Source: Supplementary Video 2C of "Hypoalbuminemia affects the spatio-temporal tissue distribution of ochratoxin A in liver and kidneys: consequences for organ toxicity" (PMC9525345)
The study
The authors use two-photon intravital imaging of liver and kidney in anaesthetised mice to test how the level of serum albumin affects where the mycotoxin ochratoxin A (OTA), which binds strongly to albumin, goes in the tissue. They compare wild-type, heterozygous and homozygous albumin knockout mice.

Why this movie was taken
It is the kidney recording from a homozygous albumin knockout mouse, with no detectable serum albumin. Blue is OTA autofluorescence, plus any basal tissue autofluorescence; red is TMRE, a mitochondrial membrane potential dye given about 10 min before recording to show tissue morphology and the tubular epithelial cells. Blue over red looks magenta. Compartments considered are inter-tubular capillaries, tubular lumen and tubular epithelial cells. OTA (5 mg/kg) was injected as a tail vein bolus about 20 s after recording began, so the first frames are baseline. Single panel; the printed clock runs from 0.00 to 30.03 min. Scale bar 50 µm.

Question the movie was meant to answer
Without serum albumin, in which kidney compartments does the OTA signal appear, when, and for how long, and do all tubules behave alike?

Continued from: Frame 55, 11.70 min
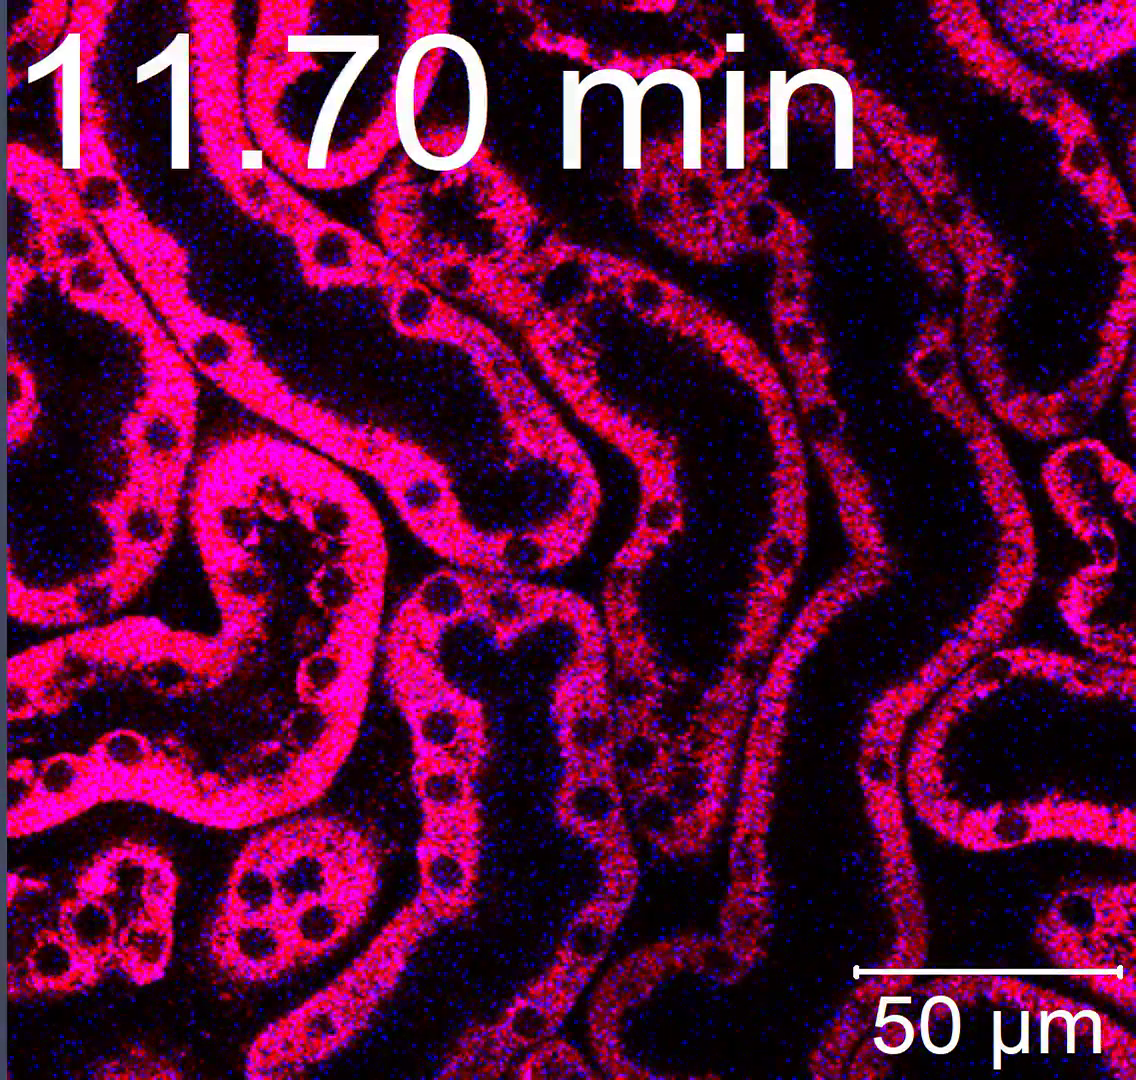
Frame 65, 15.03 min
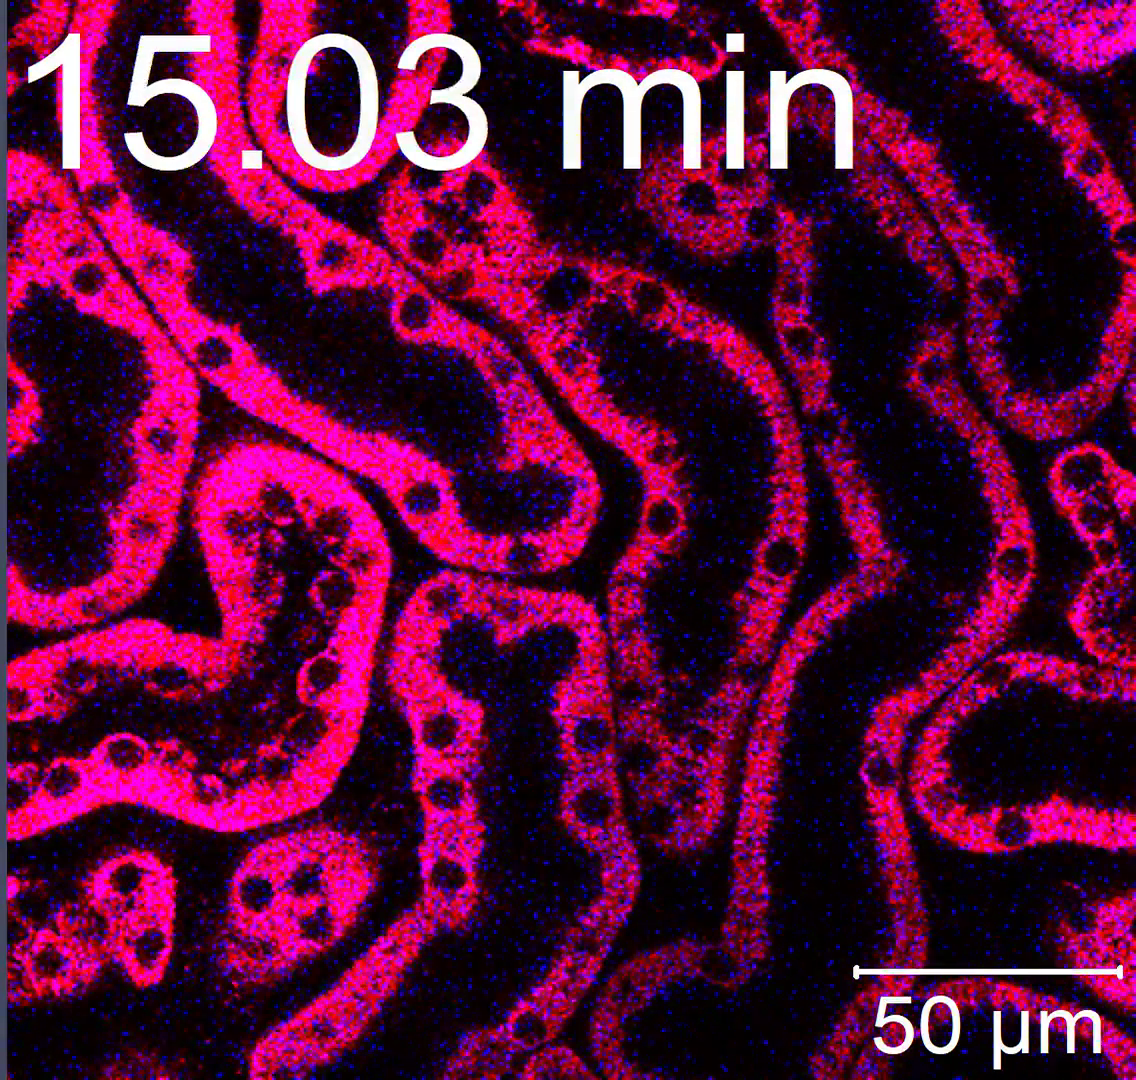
The kidney is at the end of OTA clearance. Over these 3.3 minutes the retaining proximal-type tubules lose most of what little OTA remained: the lumen of the tubule at the field edge is back at its pre-injection level, and the long and forked lumens keep only about a tenth of their peak gain. This small excess is spread evenly across the lumen, with no apical rim beyond the edge gradient seen before injection, so the brush-border pool has emptied. It could be sustained by slow release from cells or by low-level filtration or secretion of remaining plasma OTA, but it is close to the limit of detection. Capillaries show no clear OTA.

The walls of all the tubules that took up OTA are back at their pre-injection balance with TMRE, so any OTA left in their cells cannot be separated from autofluorescence. The early-cleared tubules do not refill.

The presumed distal lumen still carries no clear OTA. Different nuclei come into view there and in several small profiles, so changes in their shape mostly reflect a shifting plane. Retained TMRE gives no sign of general mitochondrial depolarisation.

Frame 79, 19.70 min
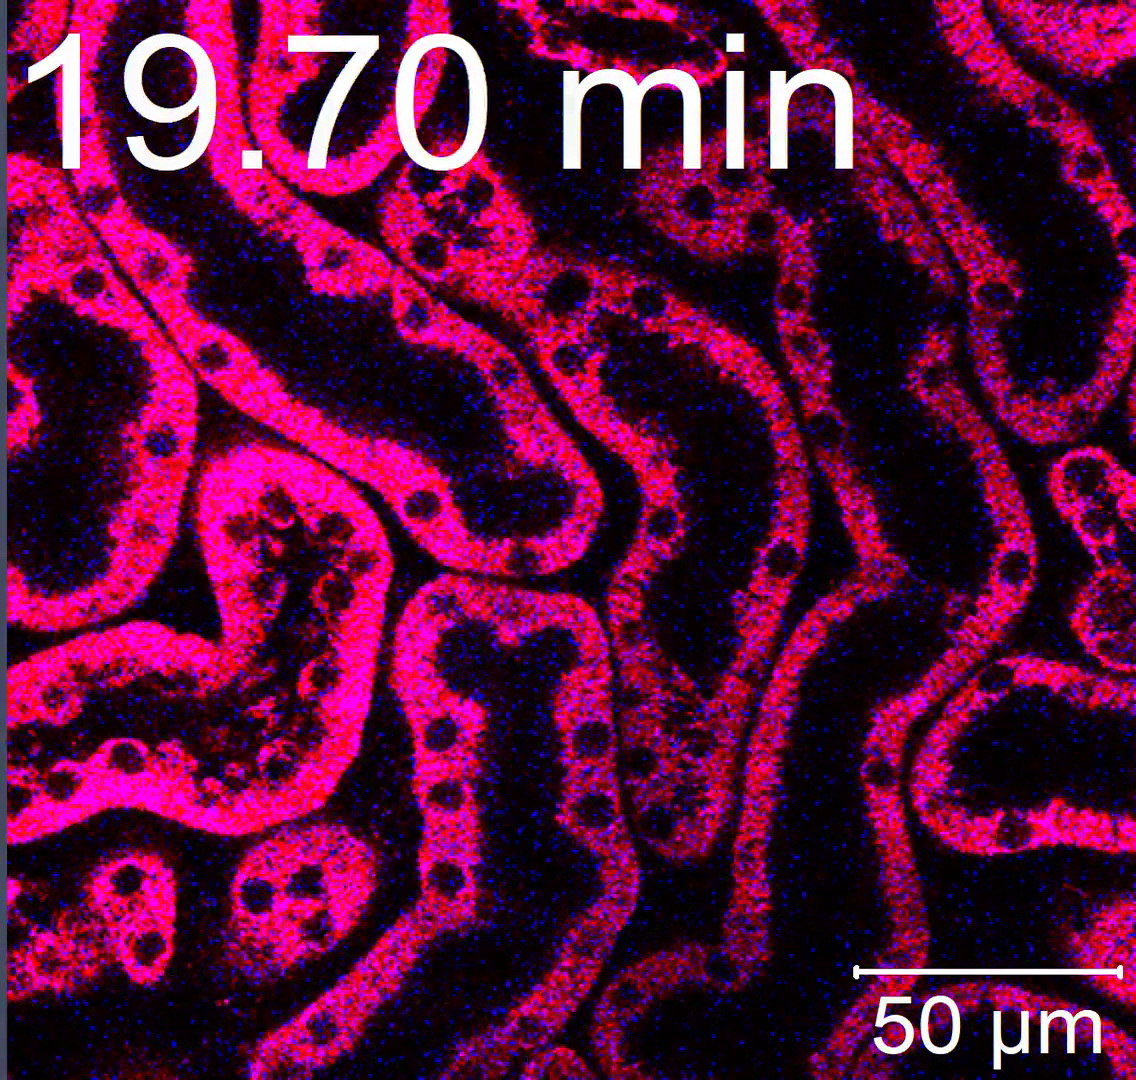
OTA handling has levelled off: over these 4.7 minutes no proximal-type tubule loses a measurable further amount. The sparse luminal haze that remains in the long and forked tubules is within about a tenth of their peak gain above the speckle seen before injection, and the tubule at the field edge shows no excess at all. The filtered pulse and its brush-border pool have therefore essentially gone. Very slow release from cells, or trace filtration or secretion, could maintain a remainder, but most of this haze is detector background and autofluorescence that was there from the start.

The epithelium shows no renewed OTA gain, and the capillary spaces stay dark, so there is no sign of a second wave of delivery or uptake. The early-cleared tubules do not refill, and the presumed distal lumen still lacks clear OTA. Its nuclei and apical outline change with a slight shift of plane. Mitochondria retain TMRE in both tubule types, so clearance is completed without visible general depolarisation, although this short recording cannot exclude later toxicity.

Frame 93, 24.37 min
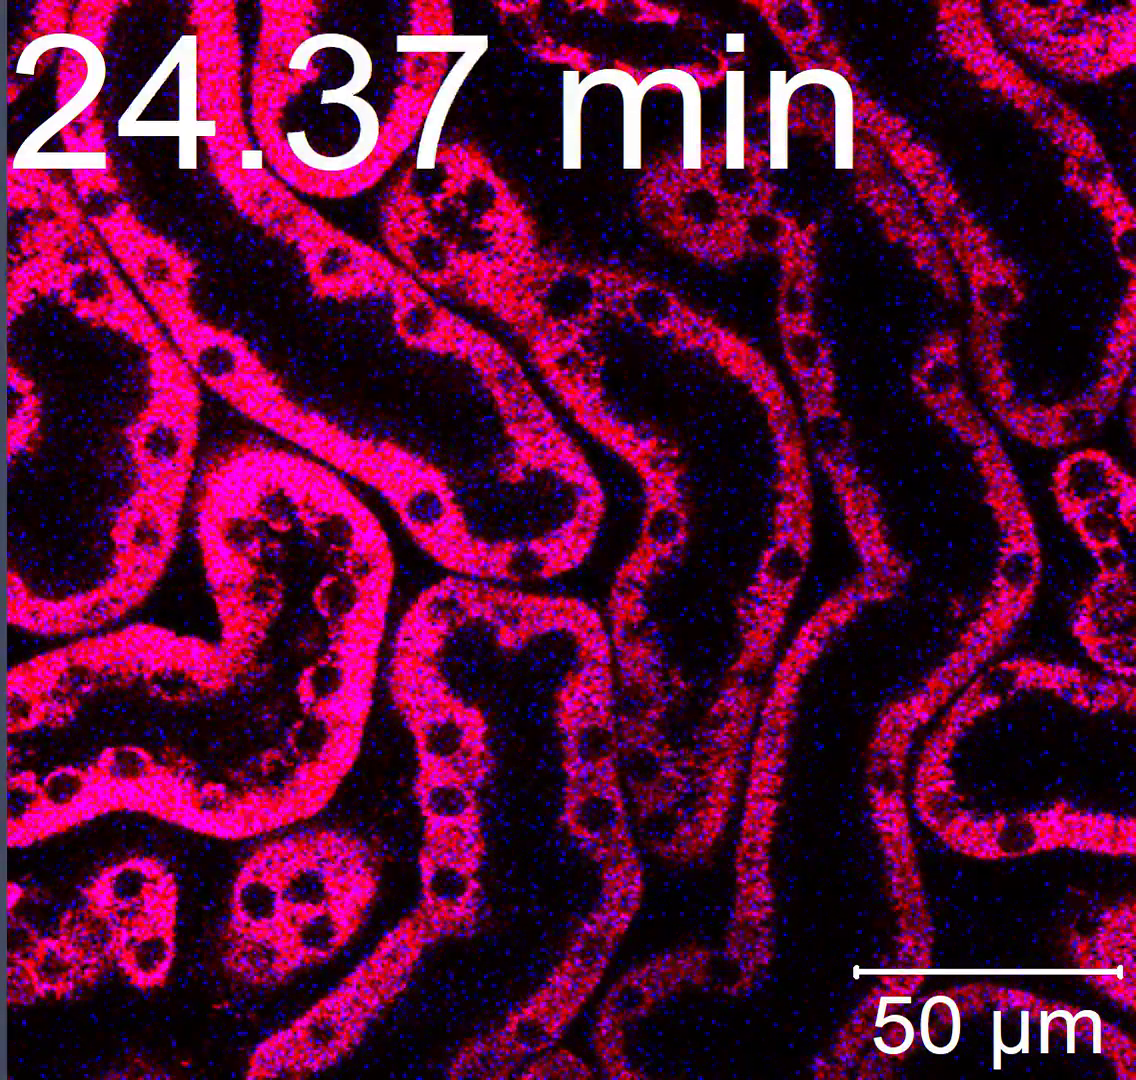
The kidney is at a steady state: over these 4.7 minutes no tubule gains or loses OTA. Proximal-type lumens keep a sparse haze, but it differs little from the speckle they carried before injection, and it is no denser than in the presumed distal lumen. Where it exceeds the capillary spaces, as in the long, forked and field-edge tubules, a similar excess was there at the start, so it probably reflects background and light from the neighbouring autofluorescent wall. Only a trace of OTA, at most about a tenth of the peak gain, could remain in the long and forked lumens, too little to say whether release from cells or continued delivery feeds it.

The forked tubule's wall shows no renewed enrichment, and the early-cleared segments do not refill. The early differences between proximal-type tubules in OTA have therefore levelled out, consistent with a passing filtered pulse and only temporary retention. Both tubule types still hold TMRE, with no visible general depolarisation; the small changes in nuclear profiles fit a slight shift of plane.

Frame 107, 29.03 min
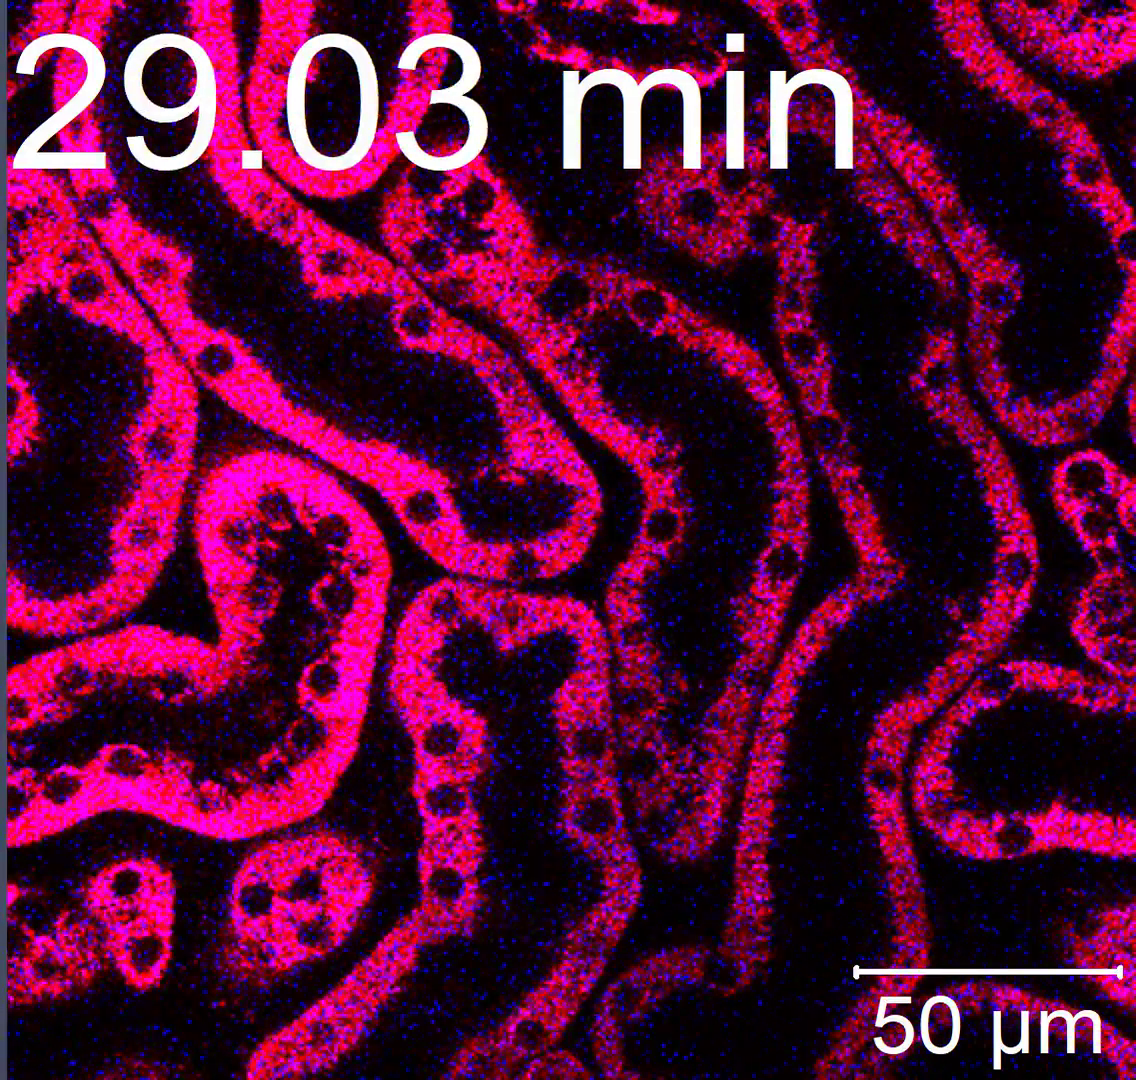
The kidney stays at its steady state: over these 4.7 minutes no tubule visibly gains or loses OTA. The faint haze in proximal-type lumens fluctuates without a trend, close to its pre-injection level, so any remaining release or delivery is too small to detect here. The walls that took up OTA show no renewed enrichment, and capillary spaces and the presumed distal lumen remain without clear OTA.

Without detectable serum albumin, then, visible OTA passed within seconds from capillaries to proximal-type lumens, lingered unequally among tubules for minutes, and entered epithelium only temporarily: briefly and weakly in the wide, early-cleared tubules, more strongly and for about ten minutes in the late-filling ones. Downstream segments may still have carried OTA too dilute to detect, so the dark distal lumen does not prove that none arrived. Both epithelia retain TMRE, so this brief exposure has caused no visible general depolarisation; small nuclear changes again fit a shifting plane.

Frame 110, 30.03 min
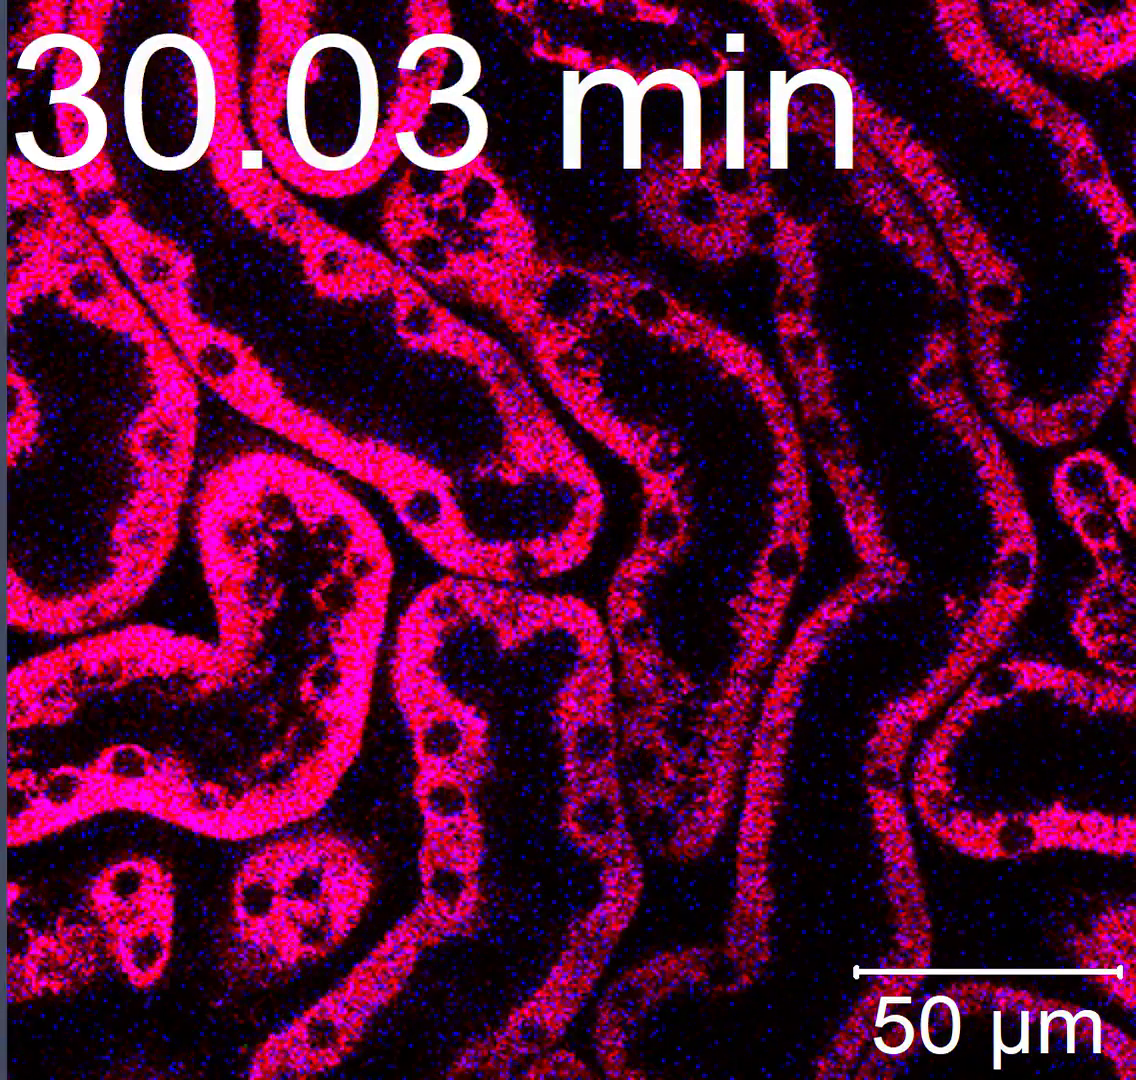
The kidney ends the recording in the same steady state: over this last minute no tubule gains or loses OTA beyond frame-to-frame noise. Lumens, capillary spaces and the walls that took up OTA are all near their pre-injection levels, and the presumed distal lumen still shows no clear OTA. Any exchange between blood, cells and urine is therefore either close to balanced or too small to detect here.

The small round tubule profiles and the presumed distal tubule briefly show different nuclei, then largely regain their earlier appearance by 30.03 min. Such quick reversal fits tissue moving through the focal plane and argues against cell swelling or shedding, supporting the earlier reading of these nuclear changes.

Both epithelia still hold TMRE, so mitochondria remain broadly energised half an hour into the recording. Average TMRE across the field is about 13% lower than at the start, but it also falls by 8–14% in the wild-type and heterozygous recordings, so dye loss, bleaching or plane shift explains it at least as well as OTA toxicity. The signal is near its ceiling in the strongest walls and could hide a modest decline there.

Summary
Glomeruli filter plasma into nephrons, and tubular epithelium then reabsorbs, takes up or secretes solutes using mitochondrial energy. At 0.00 min the epithelium holds TMRE and shows only basal autofluorescence in the OTA channel. OTA reaches capillaries at 0.27 min, two tubule lumens at 0.30 min and the wide, thin-walled lumens at 0.33–0.37 min, as capillary signal falls by about half. This order favours filtration, although no glomerulus identifies the source directly.

The pulse then travels along the nephrons. The early lumens dim from 0.4–0.7 min and are nearly clear by about 2 min, while lumens near the presumed distal tubule peak at about 1.0–1.7 min. Walls gain OTA from about 0.5 min: weakly and briefly in the wide tubules, more strongly in the forked, long and field-edge tubules, where enrichment is greatest between about 3 and 6 min. A rim of OTA also lies along their apical margin. Lumen, rim and wall then decline together, and by 15.03 min all are at or within about a tenth of their peak gain above the pre-injection level. The later luminal haze is mostly the original background. TMRE persists, with no general depolarisation visible.

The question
The movie answers most of it. Capillary OTA is brief: from 0.27 min, about half gone by 0.37 min and about a seventh left by 0.70 min. Luminal OTA lasts roughly one to two minutes in early-clearing tubules, but halves only at about 6–8 min and lasts 12–15 minutes in retaining ones. Epithelial OTA overlaps autofluorescence and TMRE, but three walls rise by a quarter to two fifths while TMRE falls only slightly, then return to baseline by about 12 min. Tubules do not behave alike, and the presumed distal tubule shows no clear OTA in lumen or wall.

In the wild-type recording OTA instead stays in capillaries, which keep more than half their peak signal at 30 min. The heterozygous one likewise keeps about two thirds for at least five minutes. In neither do lumens fill or walls become enriched. This supports loss of albumin as the cause, though with one film per genotype, genotypes inferred from file order, and no guarantee of matched display settings.

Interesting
First, OTA lingers as an apical rim after lumen cores darken (3.37–8.03 min). It exceeds what blur from the wall would give, so I am fairly sure of the rim, but unsure of its cause: brush-border binding, apical uptake, efflux from cells or slow fluid near the wall. A co-injected inert filtered tracer would reveal fluid effects; transporter or endocytosis inhibitors would test uptake.

Second, the tubules that clear first have wide lumens, thin walls and weaker TMRE, and take up little OTA. They may be earlier proximal segments, or have faster flow. The association is clear, its meaning speculative. Segment markers in fixed, relocated tissue and a flow tracer could separate these.

Third, the tubules that hold luminal OTA are also those whose cells take it up, and both pools then decline together. An earlier study in wild-type mice, at twice the dose, found strong OTA enrichment in cells it called distal and only slight, brief enrichment in proximal cells (PMC8166722). The retaining tubules here resemble the former in kinetics, yet lack the basal mitochondrial band of my presumed distal tubule, so they could be later proximal or more distal segments. Segment-specific staining would settle this, and blocking basolateral or apical transporters would show which side OTA enters.

